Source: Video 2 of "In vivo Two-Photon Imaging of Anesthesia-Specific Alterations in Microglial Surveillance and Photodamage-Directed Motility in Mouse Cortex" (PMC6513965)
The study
The authors image microglia through a glass cranial window in living adult CX3CR1-GFP heterozygous mice, at rest and after a small laser injury. They compare awake, isoflurane and ketamine conditions, 1–2 days or about 4 months after window surgery.

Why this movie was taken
It is the representative example of the laser-injury recordings. A two-photon beam (780 nm) was parked for about 0.5 s on one microglial cell, and imaging began immediately afterwards. White signal is GFP in microglia (cell bodies and processes); the injury site itself is identified by a bright autofluorescent sphere, about 20 µm across. In the protocol each frame is a projection of 6 optical sections 2 µm apart, 100–150 µm below the pial surface, every 20 s for 100 frames. The printed clock runs from 00:00:00 to 00:33:00. Single panel, no scale bar; the anaesthesia state and window age for this animal are not stated.

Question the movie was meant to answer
What, if anything, do the surrounding microglia and their processes do during the half hour after one microglial cell is laser-ablated?

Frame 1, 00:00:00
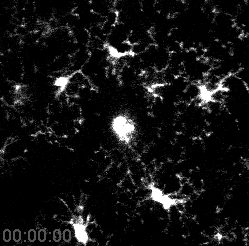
Microglia, the resident immune cells of the cortex, each hold a largely separate territory: a small soma stays put while fine branched processes continually extend and retract, sampling synapses, vessels and extracellular fluid. From other work, damaged cells release ATP, which breaks down to ADP; microglia sense it mainly through P2Y12 receptors and steer their processes up the gradient, while astrocytes may help relay the signal. Ablating one microglial cell tests whether its neighbours detect the loss, and whether they answer with processes or by moving whole cells.

At this moment the damage is done but no response is apparent. The autofluorescent sphere marks the injury, with no clear process contacting it. The gap around it, sparse in GFP, is probably the killed cell's former territory, though bleaching or normal spacing between arbors could contribute. Taking the sphere as about 20 µm, the nearest clear somata lie very roughly 70–80 µm away. A small branched GFP structure lies closer, perhaps a cell mostly outside the imaged slab. The surrounding cells remain ramified, with branches in various directions and no shared bias toward the wound. Some fine processes already lie between sphere and somata, so this is the baseline against which directed growth can be judged.

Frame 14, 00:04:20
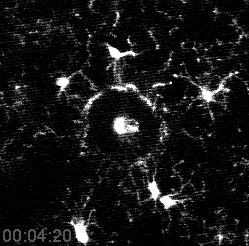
Neighbouring microglia have detected the injury and are redirecting their processes toward it while their somata hardly move. Scattered branch ends on the wound-facing side begin to align by about 1–2 min, then gather into a sharp, broken ring by 3–4 min, its crest roughly 40 µm from the wound centre. Several cells probably supply its segments; the branched structure noted earlier appears to feed one, and the side toward the paired somata lags. Directed travel has already begun. On most sides trailing branch ends have swept inward some 10–15 µm, at about 3–4 µm/min, while the ends that started closest advanced more slowly, so the ring forms where the fast ones catch the slow. This probably packs cytoplasmic GFP into crowded or swollen tips.

Behind the ring, the nearest arbor has resolved into straight, radial stalks, while many side branches there have faded, consistent with membrane and actin being redeployed rather than added. A near-uniform radius fits a diffusible cue from the centre, plausibly ATP/ADP acting through P2Y12, though the movie cannot identify it. Most of the clear zone is still uncrossed, so whether the gathered tips will go on or pause at its edge is open.

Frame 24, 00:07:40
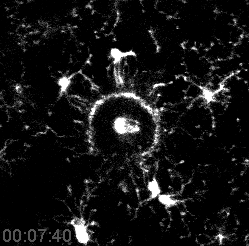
The neighbouring microglia are now driving their process tips into the cleared zone, so the front has not stalled at its edge. It has moved inward by roughly 4–8 µm on most sides, about 1–2 µm/min, which is slower than the trailing ends travelled before they joined it. The cell bodies stay at their posts, although the nearest soma and the woundward one of the pair have begun to bulge a few micrometres toward the injury.

Segments from different cells merge into a nearly continuous arc as they advance. On the flank that was diffuse, scattered tips gather into a band by about 6–7 min, and the side toward the paired somata partly catches up. The shrinking circumference alone would pack tips closer together. The gap on the side toward the distant bulky soma remains, perhaps because fewer processes lie within reach there.

Behind the front, the nearest cell's stalks separate into fine parallel strands, and the neighbouring cell's processes also point inward. Steady, similar advance by several cells suggests each follows a persisting shared cue, probably by actin-driven extension. No process yet touches the sphere.

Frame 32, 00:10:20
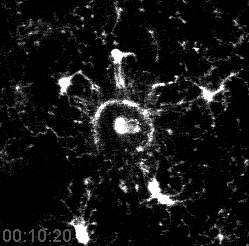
The neighbouring microglia keep closing the front on the injury, their tips travelling about another 5–7 µm inward at roughly 2–2.5 µm/min. The nearest soma and the pair lean further woundward, by a few micrometres, while the other somata stay in place. The nearest cell's thick stalks barely lengthen as its tips pull away from them, bridged only by faint strands. Growth is therefore probably concentrated in thin distal processes, too fine to carry much GFP.

The ramified cell on the flank looks more clearly recruited: straighter strands now run from its territory into the front, although its outer branches persist, so it is committing only part of its arbor. Toward the paired somata, the end of the arc breaks up and gathers into a bright cluster, perhaps a swollen tip or several converging. The gap beside it remains, so local supply of processes still limits closure.

The continued approach argues that the attractant, or the cells' commitment to it, persists beyond 10 min. The nearest tips appear within several micrometres of the autofluorescent material, but contact is not clear.

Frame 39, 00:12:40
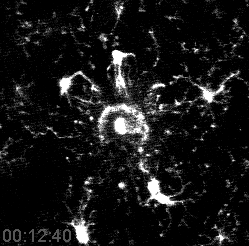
The microglial processes are reaching the injury on one side. The front has travelled another 5–6 µm inward at about 2–2.5 µm/min, so the attraction shows no sign of fading near its source. On the flank facing the ramified cell, tips now meet or overlap the dimmer, granular debris beside the sphere; autofluorescence there makes true contact uncertain. On the opposite flank, a dark gap still separates front and sphere.

The front has also changed from a smooth line to a broader, beaded band with faint signal inside it, probably because crowded tips overlap and some fine processes push ahead. Behind it, the nearest cell's stalk tapers into a longer strand. The ramified cell's main inward branch is beaded but grows brighter, most of all in its woundward half, probably as cytoplasm flows into a process the cell is committing to the wound.

The pair's GFP shifts toward the injury as its woundward soma fattens, whereas the ramified and bulky somata stay put. The cluster toward the pair has stayed where it was as the front moved on, so it is probably a swelling on a trailing process rather than a leading tip. The far side remains open.

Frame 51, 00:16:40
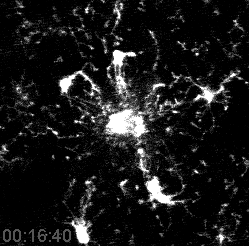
The neighbouring microglia have now closed their processes around the injury, turning a ring into a compact cap. The flank facing the ramified cell fills first; by about 14:40 tips have crossed the last gap on the opposite flank, and by 15:20 the sphere is lost within a dense mass. The mass then packs tighter until 16:40, mostly from that late flank. The ring's continuous collapse argues for converging processes rather than spreading autofluorescence, but saturation hides whether they touch, enclose or engulf debris.

No soma has travelled to the wound. The nearest soma has nevertheless shifted about 4 µm woundward, and the pair roughly 6–8 µm, its woundward soma now carrying most of the GFP; the other somata have moved little. Traction from anchored processes or early polarisation could explain this. Fine strands fan back from the mass toward several cells, and the beaded process from the paired somata now nearly joins it. The ramified cell's inward branches remain and brighten further. The far side carries only faint signal, so few processes may have come from there.

In other work, such caps probably shield healthy tissue from leaking contents; this movie does not test that.

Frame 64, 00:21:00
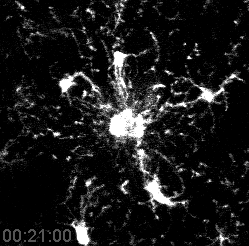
The microglia have switched from advancing to holding and reinforcing: the cap has stopped changing much, while the processes feeding it become thicker or fuller of cytoplasm. The mass tightens only slightly, mostly before about 18:40, then keeps its outline. By 21:00 the ramified cell's scattered inward strands have become a nearly continuous branch from soma to mass, the process from the paired somata has closed its last gap, and the nearest cell's stalks run as parallel strands almost to the cap. Cytoplasm probably flows into established processes, with little net tip advance left to make, though small shifts in depth could also brighten them.

A dimmer patch shows within the mass. It lies beside the sphere rather than at the cap's centre, on the granular debris already visible before any process arrived. It is therefore probably that debris with processes around or over it, although saturation hides the detail.

The cells are not wholly committed: the nearest cell's short, thick side branch becomes a longer, thinner one pointing sideways rather than toward the wound. Its soma elongates further woundward while the pair holds its shifted position. The distant bulky soma's processes still fall short, so recruitment remains local.

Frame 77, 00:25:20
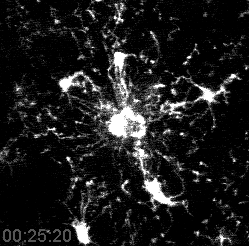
The microglia are holding the cap while remodelling the processes that supply it. The cap keeps nearly the same outline, but the dim debris patch beside the sphere becomes more distinct, with a bright border on the side away from the sphere. This fits processes packed around the outer face of the debris, although autofluorescence bleaching or a small depth shift could also darken the patch, and engulfment is not shown.

The ramified cell's link weakens. The strands joining its inward branch to the cap thin and break up from about 23:20, leaving a thick end that becomes looped and forked by 25:20, though a faint lower strand still runs toward the cap. The end has probably partly withdrawn or thinned there, while a sideways branch from the same soma becomes clearer, so the cell is still rearranging its arbor. The nearest cell's side branch also mostly breaks up, so that extension was short-lived.

Fine radial strands now show on the flank between the neighbouring cell and the distant bulky soma. I probably underestimated that side's contribution; some strands may come from cells outside the slab. The nearest and paired somata keep their woundward displacement, and the others remain in place.

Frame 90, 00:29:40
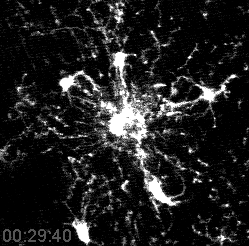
The microglia keep the wound capped about half an hour after the injury, and fine processes are now filling in just outside it. The cap's outline stays nearly the same size, but by 29:00–29:40 the border around its dim debris patch becomes frayed and granular, and the patch is less sharply set off. Tips there are probably still rearranging, so the well-defined border was not a fixed shell.

Supply lines are uneven. The process from the paired somata becomes a fuller, more continuous link to the cap, and the neighbouring cell's terminal cluster, on another flank, brightens against it. The ramified cell's inward branch pushes a pointed end toward the cap at about 26:40–27:20. That end then breaks up, but bright fragments spread through the space between it and the cap, so the cell may be rebuilding its link through several finer branches.

Fine arbors sharpen across the field, even far from the wound, so a small depth shift or steadier tissue probably contributes. GFP just outside the cap rises more than that background, by about a third overall and by half or more on the formerly sparse far side, which suggests some further arrival of processes. The nearest soma continues to stretch woundward; the others hold position.

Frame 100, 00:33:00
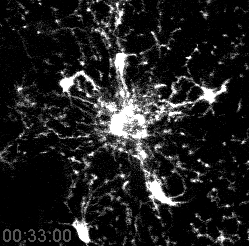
The microglia end the recording still holding the cap, while individual cells adjust the processes that supply it. The cap keeps its size and place, and a fairly smooth border surrounds the dim debris patch again from about 30:20, although the patch looks more granular at 33:00. The earlier fraying was therefore probably a brief fluctuation. The surrounding halo of fine processes keeps filling in, including on the far side.

The process from the paired somata thins near its soma from about 31:20, but its link to the cap persists. The ramified cell pulls back its sideways process, shortening it by roughly half after 30:40, while the space between its inward branch and the cap fills with bright branches. That is consistent with reallocating its arbor toward the wound, though ordinary turnover could also shorten one process.

Over 33 minutes, then, nearby microglia answered the ablation mainly by sending processes, and no soma reached the wound. The nearest soma has nevertheless become markedly elongated, its centre about 9 µm closer and its woundward end drawn out into the stalk; the pair ends about 6–8 µm closer. The cap's persistence suggests a lasting cue or adhesion among the tips, which this movie cannot separate.

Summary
Microglia hold separate territories and survey them with motile processes. At 00:00:00 the injury sat in a GFP-poor gap among ramified cells showing no shared bias. Within 4 min, trailing wound-facing processes from several cells swept inward at 3–4 µm/min and caught slower leading ones, forming a broken ring about 40 µm from the centre. The ring contracted as a nearly continuous front, at 1–2 µm/min by 07:40 and 2–2.5 µm/min by 12:40, while straight strands formed behind it. Between 14:40 and 16:40 it collapsed into a compact cap.

From about 18:40 to 33:00 the cap kept its size while individual supply processes thickened, broke up and re-formed, and fine processes filled in around it. No soma travelled to the wound, but two sites shifted: the nearest soma elongated and moved about 9 µm woundward, and the paired somata about 6–8 µm. The other somata barely moved.

The geometry fits a diffusible attractant. Other work implicates ATP/ADP and P2Y12 [PMC7769883, PMC6916289], and suggests such caps protect tissue; this movie tests neither.

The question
Surrounding microglia send processes to the ablated cell's site from several directions, cap it within about 17 min and keep it capped until 33 min, without their cell bodies reaching it. The movie answers this clearly for this one injury: 00:00:00 gives the baseline, 04:20 and 07:40 the ring, 12:40 the approach, 16:40 the cap, and 25:20 and 33:00 its maintenance.

It answers only partly which cells contribute, since some may lie outside the slab and the side toward the distant bulky soma fills late and weakly. Contact, engulfment, the signal and any protective effect remain unresolved, as do effects of anaesthesia or window age. The dim patch in the cap is debris seen from the first minutes, so it is not evidence of engulfment.

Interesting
1. The nearest soma tapers toward the wound, its centre moving about 9 µm and its rear edge 5–6 µm after allowing for drift; the pair shifts similarly but earlier. Processes may pull on the somata, or migration may be starting. After other cortical laser lesions, process extension precedes cell-body migration, and migrating cells form a leading process within hours [PMC13476746]. I am fairly sure of the shifts, though depth changes could add to them. Deeper stacks with a vessel reference, followed for hours, would test this; cutting the stalks would test for tension.

2. The cap persists while links to it change: the ramified cell's thins after 23:20 and its gap refills by 33:00, whereas the pair's persists. Tips may adhere to one another or to debris. I am fairly sure of the changes, though depth shifts could mimic some. Sparse multicolour labelling would follow individual tips; blocking P2Y12 after capping would test whether a cue is still needed.

3. Separate cells' tips form one smooth front whose speed is not steady: trailing tips run fast, slow on joining it at 1–2 µm/min, then speed up to about 2.5 µm/min near the wound. Crowding, a steepening gradient or coordination between tips could explain this. I am sure of the front and fairly sure of the speeds, which rest on an approximate scale. Imaging an ATP sensor alongside microglia, and ablating one contributing cell, would help separate these.

